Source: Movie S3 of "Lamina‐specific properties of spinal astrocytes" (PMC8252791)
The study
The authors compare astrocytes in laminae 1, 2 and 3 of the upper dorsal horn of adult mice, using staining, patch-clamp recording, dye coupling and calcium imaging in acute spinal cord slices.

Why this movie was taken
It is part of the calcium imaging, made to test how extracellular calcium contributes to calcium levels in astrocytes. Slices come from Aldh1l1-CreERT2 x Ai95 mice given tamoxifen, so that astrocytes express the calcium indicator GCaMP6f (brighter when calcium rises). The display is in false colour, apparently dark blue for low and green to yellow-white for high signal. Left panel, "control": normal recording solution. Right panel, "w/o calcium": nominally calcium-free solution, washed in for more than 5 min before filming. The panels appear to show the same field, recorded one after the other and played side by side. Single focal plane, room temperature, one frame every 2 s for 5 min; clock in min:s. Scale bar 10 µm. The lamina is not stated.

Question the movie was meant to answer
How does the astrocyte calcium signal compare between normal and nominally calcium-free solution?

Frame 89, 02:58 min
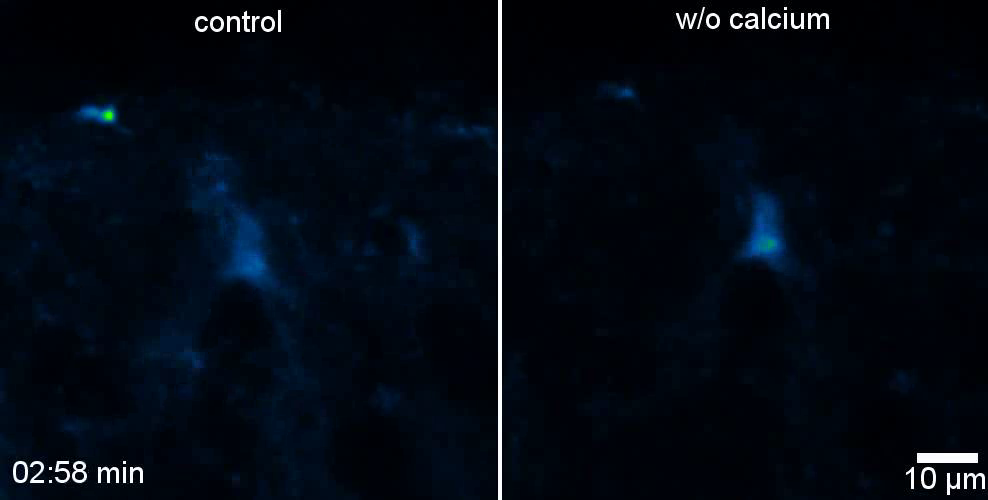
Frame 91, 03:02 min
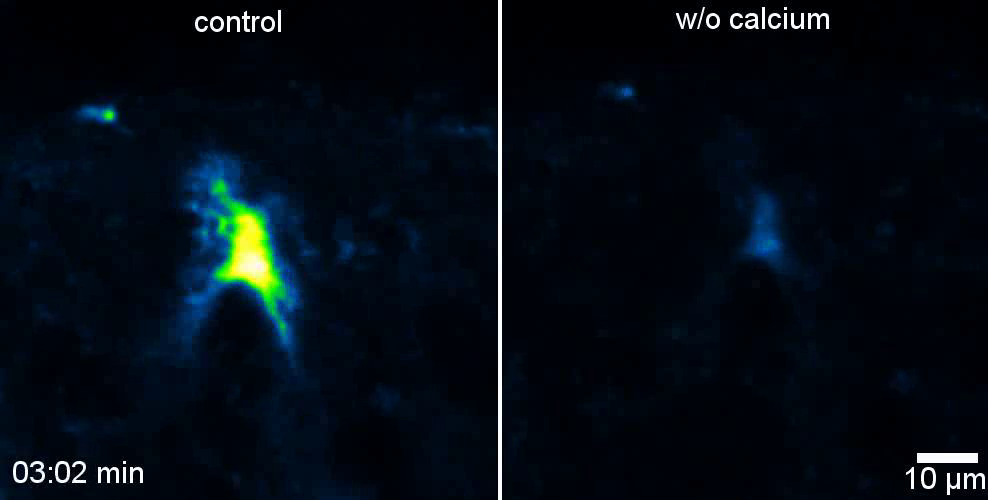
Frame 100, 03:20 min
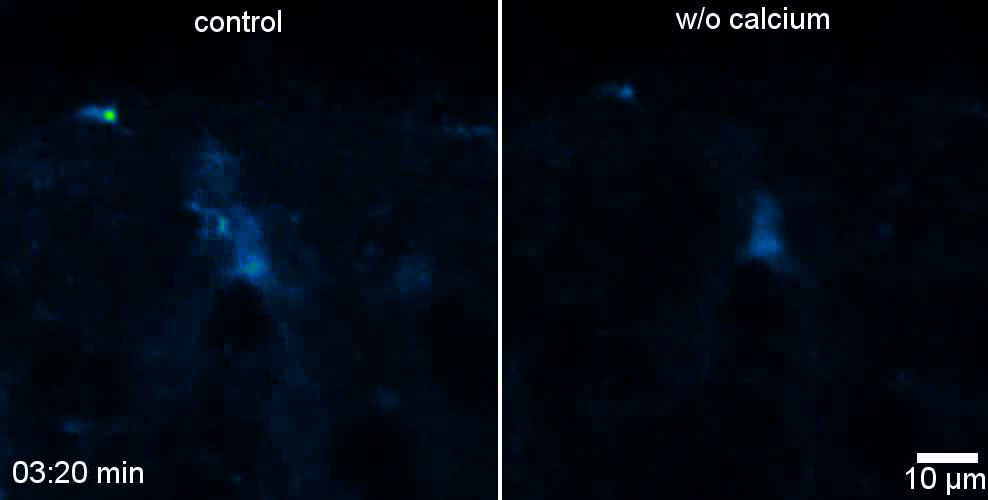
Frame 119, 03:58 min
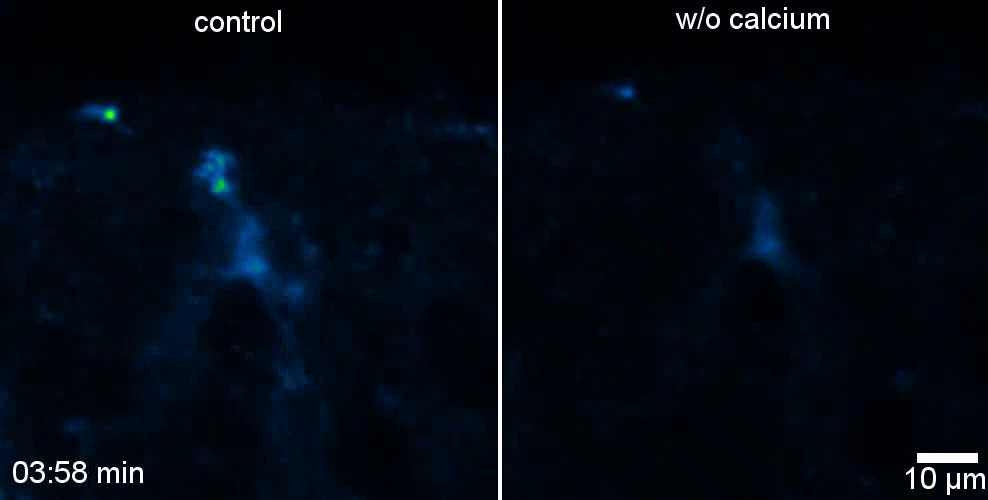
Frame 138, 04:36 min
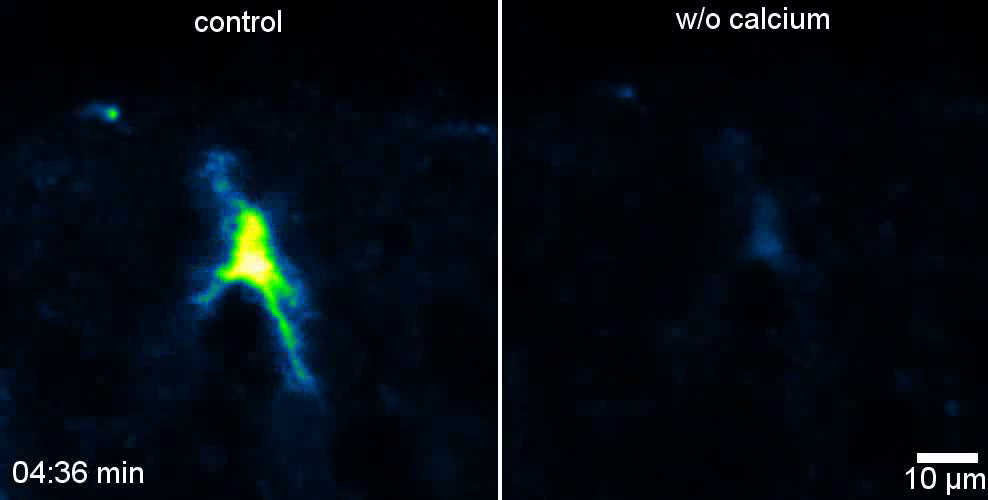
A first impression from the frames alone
Separate parts of the cell light together while the branches between them stay dim. Seen: at 03:16 the soma, the distal part of the long gap-side branch and a patch across the gap are all high, with the inner branch dark. At 04:34 the pole, the same branch tip and the far-end tuft are raised while the connecting stretches are weak. Inference: a single wave leaving the pole does not easily explain this. A shared external trigger such as a transmitter or ATP reaching several sites, or a fast electrical or IP3 signal, could fire them nearly together. Alternatives: an outward pulse whose inner part had already emptied within the 2 s interval, or a connecting branch outside the focal plane.

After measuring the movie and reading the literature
Branch tip and cell body flash together once
Once in five minutes (1 of 7 flashes of this branch tip with a dark branch behind it) the cell body of one spinal astrocyte, the tip 16 µm away and a third patch brightened in the same 2-second frame, which chance overlap of local events can explain, though a shared trigger is not ruled out.

The question was whether separate parts of one dorsal-horn astrocyte light together without the branch between them, which would favour a shared trigger or fast signal over a travelling wave. The tests that would settle this, fast 3D imaging and receptor block, cannot be run on this movie, and neither other movie is a calcium recording.

One of the two cited moments is real. At frame 98 the soma, a branch tip about 16 µm from the soma pole and a patch across the gap all rise within one 2 s frame, while the middle of the branch stays at baseline (tip 9.8 to 60.3, mid 11.2 to 10.0). The same mid-branch window brightens strongly in 12 branch-wide events, so it can register an invasion. Frame 137 is different: tip and tuft were already raised, only the soma and pole switch on, and the whole branch follows one frame later.

The tip is also active on its own. Seven of its 16 onsets leave the mid branch silent, and in four of those seven the soma is quiet too; at 67 the soma was fading and at 79 it rose one frame later. The frame-98 flare has nearly the footprint of five of the six other flares (correlation 0.92-0.96). Branch-silent flares are not locked to the soma (1 of 7 in the same frame, chance 0.8, p = 0.61). One such match is expected in roughly half to three quarters of shuffles, and a match including the patch in 2.8-7.5%, before allowing for choosing the case after looking.

Some results go against pure chance. Across 25 process sites, onsets outside branch-wide events cluster more than shuffles (p = 0.008; cell sites 0.0045), and frame 98 is among the top frames. The clustering disappears in soma-quiet frames (p = 0.23 and 0.26), so it may be ordinary coupling between soma and nearby processes, and neighbouring sites are not fully independent. At frame 79 several spots brighten together just before the soma.

An emptied outward pulse is unlikely: in 8 of 8 full events checked the mid branch was still bright when the tip lit, although in 3 of 12 it emptied within one frame.

I therefore favour overlap of local events (about 55%) over a shared trigger (about 23%), with the cause untested. The paper analyses soma events only, by stated choice, and Fig 7e gives one mean trace for apparently this cell. Local process events without soma involvement are already described in spinal astrocytes (PMC9006623). What remains is one suggestive coincidence in one cell.

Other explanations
1. Shared trigger (transmitter, ATP) reaching several sites, about 23%. For: onset clustering outside branch-wide events (p = 0.008 / 0.0045); five sites in frame 98; frame 79. Against: clustering is lost in soma-quiet frames, which suggests ordinary soma-to-process coupling but also has fewer onsets and so less power; tip flares not locked to soma; no field-median rise at 98 (3.51 against 4.02), though one background window rose at 97-100. The paper's unchanged soma rate in TTX does not test it.
2. Outward pulse that had already emptied, about 8%. For: in 3 of 12 branch events mid fell to 3% or less of its peak in one frame (46, 76, 128). Against: in 8 of 8 full events checked mid was at 65-100% of its local peak when the tip was lit; at 98 its excess was 0.6.
3. Connecting branch out of focus, about 8%. Against: the same stretch is bright at 91 and 122. A second branch in z or slow z change is not excluded.
4. Fast electrical or IP3 signal, about 4%. No positive evidence; 0.5 Hz cannot test it.
5. Display, compression or splice artefact, about 2%. Against: no duplicate frames (smallest frame difference 0.72) and a plausible decay over 98-100.

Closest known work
NEAREST OPENED: PMC9006623 (passages), mouse spinal cord astrocytes with calcium oscillations mainly restricted to the gliapil and occasionally involving the soma. Same: tissue and local events. Left as new: only a single same-frame soma, tip and patch onset in one cell, which is an example and not a finding.
PMC8216559 (passages), review: process microdomain events far more frequent than soma events. Differs: no dorsal horn timing in passages read.
PMC5524333 (passages): events range from whole-cell to under 5 µm and under 2 s. Differs: cortex.
PMC11089000 (passages): compartments described as mostly uncoordinated; conditional process-to-soma spread in hippocampus. Relevant to frame 79.
PMC11062919 (passages): focal transmitter raises events near and beyond 10 µm in the same astrocyte, peaking at least 1 min later; keeps rival 1 open.
PMC12204480 (passages): compartment differences in an Alzheimer's model; synchrony measured between somas, not within a cell.
PMC10278990 and PMC8215280: NOT opened, abstracts only; process-first signals, and quasi-synchronous soma and process rises in noradrenergic arousal.

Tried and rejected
Frame 137 as a second case: rejected, tip already raised. My first statement that six tip flares were soma-silent: corrected to 4 of 7. General tip-soma locking: not found (p = 0.30 all flares, 0.61 branch-silent), while mid branch is locked (13 of 13 within one frame, p = 0.013). Patch-soma locking: 5 of 10, p = 0.23. Triple match allowing one frame either way: 41% by chance. Grid synchrony test with positive control (all frames, p < 0.001): positive outside branch-wide events, negative in soma-quiet frames. Field-wide flash: field median did not rise. Drift corrected, result unchanged. Duplicate frames: none. Calcium-free panel: 18 of 150 frames had two or more active patches by a simple threshold, not assigned to this cell and not used. A check printed nothing and was repeated as a check.

